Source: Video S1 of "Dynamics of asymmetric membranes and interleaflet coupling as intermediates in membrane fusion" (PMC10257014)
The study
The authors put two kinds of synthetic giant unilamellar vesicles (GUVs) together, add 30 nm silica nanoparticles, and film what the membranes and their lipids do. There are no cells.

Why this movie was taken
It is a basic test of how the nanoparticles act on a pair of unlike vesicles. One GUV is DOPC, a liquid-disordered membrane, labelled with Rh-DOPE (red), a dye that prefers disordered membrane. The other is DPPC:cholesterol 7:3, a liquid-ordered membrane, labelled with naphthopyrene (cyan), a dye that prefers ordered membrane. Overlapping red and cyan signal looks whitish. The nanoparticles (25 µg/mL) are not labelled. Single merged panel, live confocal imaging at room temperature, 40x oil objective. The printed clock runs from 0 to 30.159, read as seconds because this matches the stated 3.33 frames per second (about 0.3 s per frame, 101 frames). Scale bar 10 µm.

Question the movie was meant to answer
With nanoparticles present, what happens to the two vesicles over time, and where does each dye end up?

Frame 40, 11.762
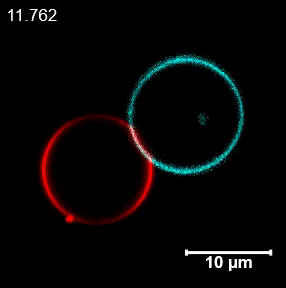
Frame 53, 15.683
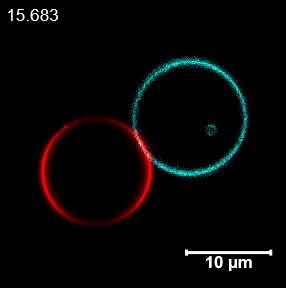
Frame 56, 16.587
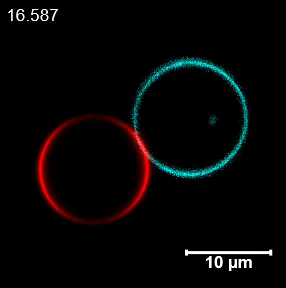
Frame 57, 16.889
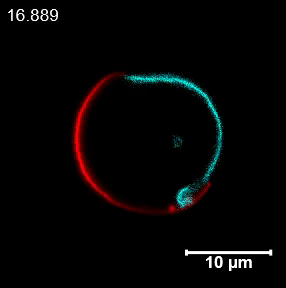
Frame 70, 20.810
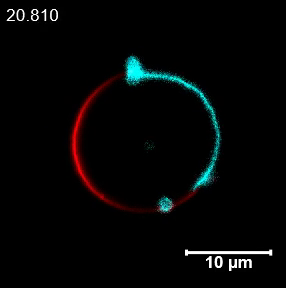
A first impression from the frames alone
Donor-down, acceptor-up signal at the contact does not match a classical hemifusion diaphragm. In the frames, naphthopyrene at the contact falls to about half over about 2 s while Rh-DOPE there rises about 20% (values from the notes). An expanded hemifusion diaphragm is one bilayer made of the two inner leaflets, so both dyes should drop there. Rh-DOPE rises instead. Two inferences remain. Outer-leaflet lipid may have exchanged while two bilayers stayed stacked. Or energy may pass from naphthopyrene to rhodamine, which requires the membranes to be within a few nanometres. The second would be useful here: a contact held open by 30 nm particles should give no transfer, so onset at 14.5 s could mark the loss of a particle-sized or hydration gap just before fusion. The notes treat energy transfer only as a minor correction to hemifusion.

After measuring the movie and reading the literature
Contact dyes change before a "direct" vesicle fusion
In one filmed pair of vesicles, the blue-green dye where they touch falls to half and the red dye rises modestly over about two seconds before they merge, which fits mixing of the outward-facing lipid layers (hemifusion) better than energy passing between dyes, although the authors present this event as fusing directly and the cause is untested.

In this one event the contact changes before the vesicles fuse, as the first reader saw. Naphthopyrene falls from 0.94 at frame 49 to 0.52 at frames 55-56 while the rest of the ordered vesicle holds within 2%. Rh-DOPE rises 16-20% over the contact and 26-30% at its centre. Drift, bleaching, bleed-through and dye orientation do not explain the naphthopyrene fall.

The tests that would settle the cause (lifetime, photobleaching, an inner-leaflet label, labelled silica) cannot be run on a movie. Two inferences can still be checked.

The first holds. An expanded hemifusion diaphragm should halve the red. Video S3 shows one: a widening flat septum, no naphthopyrene, red down to about 0.7. Here red goes up.

The second, energy transfer across a closing gap, is unlikely as the main cause. The vesicles move about 0.3 um apart as dimming proceeds. Dimming begins at the rim, and at the upper edge donor halves with no acceptor gain. Measured from the traced red membrane, ordered membrane 0.7-0.9 um away is at 0.54 of baseline, and the pooled strip is at 0.60 where no earlier three-frame window fell below 0.94. In Video S4 naphthopyrene falls to a quarter where Rh-DOPE has left and stays near full where it remains.

Outer-leaflet exchange between stacked bilayers fits best, at about 0.62. It predicts half the naphthopyrene and up to 1.5 times the red, and the source reports this dye pair in other events as hemifusion. But a direct test came out mixed. Red on the dim strip is near the half-leaflet prediction close to the contact (263 of 314), short at 6-8 px (151 of 283), nearly absent at 8-10 px, and far short on the upper side. Naphthopyrene may therefore also be leaving a disordered patch, with some of the red rise due to the flattening contact; red already tracked vesicle distance earlier (r = 0.71). Contacts in Videos S2 and S3 also carry extra red with naphthopyrene mostly undimmed.

The exact signature appears in 0 of 3 other movies; naphthopyrene loss with red gain beside the contact appears in 2 of 3. What the paper does not say is that Video S1, captioned direct full fusion and shown in Fig. 1 only at 0.0 and 23.7 s, has a visible change lasting about two seconds. The paper counts 17 direct events; only this one could be examined, so no claim is made for the others.

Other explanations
1) Energy transfer as the gap closes (about 0.05 as main cause). For: donor down, acceptor up; whether the 405 and 561 nm tracks ran together is not stated. Against: vesicles move apart as dimming proceeds; donor halves at the upper edge without acceptor gain; Lo membrane is at 0.54 at 6-8 px (0.7-0.9 um) from the traced red membrane, where no acceptor membrane faces it. In mmc5, Npy at the contact falls to 0.24 where Rh-DOPE is gone (27 units) and stays 0.91-1.06 where red is about 500. In mmc3 contact Npy stays 0.83-1.0 under about 1430 units of red to frame 25, later falling to 0.72 as red also falls. A small contribution, or transfer to Rh-DOPE that has entered the Lo membrane itself, is not excluded.
2) Npy leaves a locally disordered Lo patch, with the red rise mostly from geometry (about 0.25, raised after). For: Npy loss reaches further than red; red rise coincides with flattening. Against: red exceeds matched free membrane by 36-42%, larger than earlier distance swings produced.
3) Classical expanded hemifusion diaphragm over the whole contact (about 0.05). Predicts red to half; red rises. mmc4 is the positive case: Npy 0.0, red 0.95 then 0.71, flat expanding septum.
4) Focus, bleaching, bleed-through or compression (about 0.03). Free ring constant; Npy channel shows almost no red bleed-through; no earlier 3-frame window resembles it.

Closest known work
Nearest opened: PMC10257014 (the source). Same: dyes, particles, half-Npy with Rh-DOPE gain, read as outer-leaflet exchange. Differs: reported on Lo membrane beside the contact in events classed as hemifusion, not at the contact of this event. Left as new: in 1 event classed as direct, a visible contact change precedes fusion by about 2 s.
PMC5374201 (opened at keyword passages): SNARE and myricetin-arrested GUV hemifusion, read as not expanding widely; no two-phase membranes.
PMC2849057 (large protein-free hemifusion diaphragms, cited in PMC5374201): not in the open collection, so not compared.
PMC7615193, PMC11365115: abstracts in search results only; tension effects and pores in diaphragms.
One search found no paper on naphthopyrene-rhodamine transfer at vesicle contacts.

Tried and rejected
Gap closing: vesicles move apart. Dye orientation: matched membrane used. Bulging of the DOPC vesicle as the reason for the dim strip: traced membrane lies only 0.5-1 px outside its circle, and the strip survives when distance is taken from the trace. Clipping as source of red rise. Geometry as sole cause of the red rise: not favoured but not closed. Npy deficit at 174-180 deg from frame 41: dropped, moving bright spot inflates the baseline. The red-ring contact ratio failed in mmc5 (gave 0.0) and was replaced by the cyan-ring version. Faint red along the far Lo membrane: compression residue.

